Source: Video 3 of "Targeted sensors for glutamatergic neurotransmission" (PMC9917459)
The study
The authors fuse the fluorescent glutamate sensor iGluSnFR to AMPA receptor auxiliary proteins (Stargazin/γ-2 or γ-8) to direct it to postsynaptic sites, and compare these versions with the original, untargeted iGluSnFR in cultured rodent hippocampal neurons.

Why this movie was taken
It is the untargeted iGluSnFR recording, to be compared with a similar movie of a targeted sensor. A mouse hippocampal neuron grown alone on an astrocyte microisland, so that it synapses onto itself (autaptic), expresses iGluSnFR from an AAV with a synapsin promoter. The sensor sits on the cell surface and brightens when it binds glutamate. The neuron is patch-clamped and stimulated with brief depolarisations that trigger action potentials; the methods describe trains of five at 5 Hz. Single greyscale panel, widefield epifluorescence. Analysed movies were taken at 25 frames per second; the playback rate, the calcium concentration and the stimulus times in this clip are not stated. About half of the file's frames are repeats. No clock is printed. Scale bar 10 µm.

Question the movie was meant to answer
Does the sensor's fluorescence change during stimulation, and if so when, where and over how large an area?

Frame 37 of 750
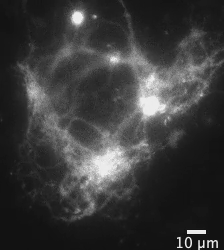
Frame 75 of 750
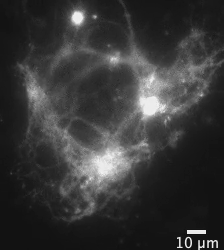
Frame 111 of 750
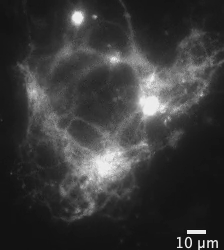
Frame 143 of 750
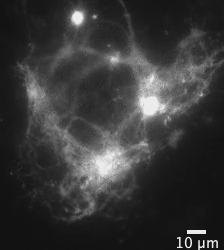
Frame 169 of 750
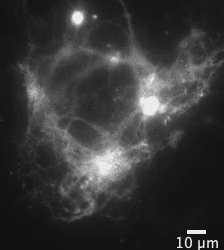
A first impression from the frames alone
The evoked iGluSnFR response declines in one part of the arbor while the rest keeps its response. Seen: averaged per train, the lower arbor falls to a little over half of its first response and the left-hand band to about two thirds, mostly over the first six trains. The neurites above and beyond the body keep theirs. Resting signal changes only about 1-3% and the layout is stable. Trains 1 and 6 are sampled at the same offsets (0, 6, 10, 16, 20 frames), so frame-timing aliasing is a poor explanation. The left-hand band and the neurites by the body lie at a similar height in the image, so a row-by-row camera readout delay is a poor one too. Inference: boutons on one set of axon branches may depress more; spikes may sometimes fail at a branch point feeding this territory; or the responsive surface sensor may be lost there while unresponsive sensor holds up resting brightness. Activity-dependent presynaptic depression is known elsewhere. Branch failure is the less expected option and predicts all-or-none loss of single rises.

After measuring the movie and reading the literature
Glutamate signals fade mainly in one neuron region
In one self-connected neuron, the glutamate signal evoked by ten bursts of stimulation faded gradually by roughly 35-45% across one broad region but only by about 10-15% elsewhere, while resting brightness stayed nearly the same in both; whether less glutamate was released there or the sensor failed there was not tested.

This movie shows one self-innervating hippocampal neuron given ten short stimulus trains while untargeted iGluSnFR reports glutamate. The question was whether the response fades in only part of the cell. The cause cannot be tested here: no currents, presynaptic marker or saturating glutamate come with the clip.

The fading is real in this cell. The lower arbor and left band fell below the upper neurites in 9 of 9 later trains, ending near 0.56-0.65 of the first train against 0.83-0.93. Among tiles, 113 of 139 in the lower territory but 17 of 165 in the upper fell below 0.75; choosing decliners on some trains and testing others gave the same split. Decline is correlated over 20-30 µm. The border is not clean: 28 of 152 decliners lie in the upper territory, a bottom loop is largely preserved, and the very first responses shrink everywhere. Drift, focus, clipping, background and frame sampling do not explain it.

The decline is graded, with fitted constants of 15-27 spikes. Intermittent loss of half the territory's signal would have been detected and was not seen; losses of 30% or less would be missed. Shared fluctuations above noise remain unexplained, so partial failure in small branches stays open.

Less glutamate or less sensor? Bleaching can suppress evoked iGluSnFR signals while synaptic currents persist (PMC9129874), and the source authors lean towards a similar process without deciding. Against that, resting light fell no more in the declining territory, and regions starting alike diverged. Ambient glutamate or internalised bright sensor could mask a loss. Against simple vesicle depletion, the decline does not deepen within trains. I infer a regional fall in release at about 50%, sensor loss at about 28%.

The source paper already reports that a subset of iGluSnFR regions runs down with stable baseline and that the targeted sensor largely avoids this. Its targeted-sensor movie shows no regional decline in 6 of 6 regions, but that is a different cell and sensor. What is left as new is modest: in one cell of one, the declining places form a broad region. Bouton-scale differences along one axon are known (PMC3457933, PMC10230035). Eight searches found no report of a regional split like this one.

Mapping rundown in the six iGluSnFR cells already recorded would show whether regions are usual; saturating glutamate before and after would separate release from sensor.

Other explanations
1. Regional loss of responsive sensor (use-dependent bleaching, internalisation), about 28%. FOR: PMC9129874 shows bleaching suppresses evoked iGluSnFR signals with unchanged EPSCs; the source authors suggest a similar process. AGAINST: no extra resting loss in the lower territory. Against that argument: the 'lower' box alone loses about 0.6% more than 'right', though 0.25% less than 'top left'. Even 0.6% would make the responsive pool only about 1-2% of resting light, needing an implausibly large sensor response (inference). Rising ambient glutamate or internalised but bright sensor could hide the loss. Not excluded.

2. Spike failure. All-or-none failure of the whole territory, about 3%: in 35 late pulses one cluster fits better in 3 of 3 boxes (ΔBIC about -10), whereas injected 80% and 50% losses are detected (90-100% below the real minimum, positive BIC gain). Injected 30% losses are not reliably seen. Partial failure in small branches, about 11%: untested and not excluded. In its favour, residual fluctuations (SD 0.09-0.12) exceed noise (0.02-0.035) and are shared by the lower and lower-left boxes with three different reference regions (r 0.75-0.83). Sampling at about 2.5 frames per spike could also produce this.

3. Uneven local perfusion or falling Ca2+, about 6%. Local perfusion was used. The preserved bottom loop argues against a simple gradient.

4. Drift, focus, clipping, background or aliasing, about 2%.

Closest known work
Nearest: PMC9917459 (source; passages opened). Same: iGluSnFR rundown in some ROIs, stable F0. New here: in this one cell the declining places form one broad region.

PMC9129874 (passages opened). Same: evoked iGluSnFR signals lost use-dependently without loss of transmission. Differs: deliberate strong bleaching of the whole field; no regional pattern in the passages read.

PMC10230035 (passages opened). Same: autaptic hippocampal neurons, glutamate imaging, release differing among sites. Differs: sensor on astrocytes, paired or short trains, fine-scale mixing.

PMC3457933 (passages opened). Same: release differs among boutons on one axon, and even those on one dendritic branch. Differs: bouton scale, no rundown over a region.

PMC6078905, PMC3781340 and PMC8221596: title and abstract opening only. Leads on position-dependent plasticity, bouton groups during depression, and faithful distal axonal spikes.

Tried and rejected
- Frame aliasing as the cause of the split: matched trains 1 and 6 and same-frame ratios still show it.
- Drift, focus, clipping, background: checks.
- Starting brightness or response: overall Spearman with F0 -0.10 and ΔF -0.01; with ΔF/F 0.12 (p 0.02, weak). Within the upper territory ΔF/F -0.31 and F0 +0.35, so not fully independent there.
- Territories drawn by eye: held-out test keeps the effect.
- Whole-territory all-or-none failure: rejected, with injected controls.
- Pulse-number pattern in the lower/right ratio: within 0.04 log units, no within-train trend after detrending.
- Lower-right patch dips and recovers: one small noisy box, one residual below 0.5; not pursued.
- First Video 4 analysis had a wrong onset and ratios mostly above 1; redone.

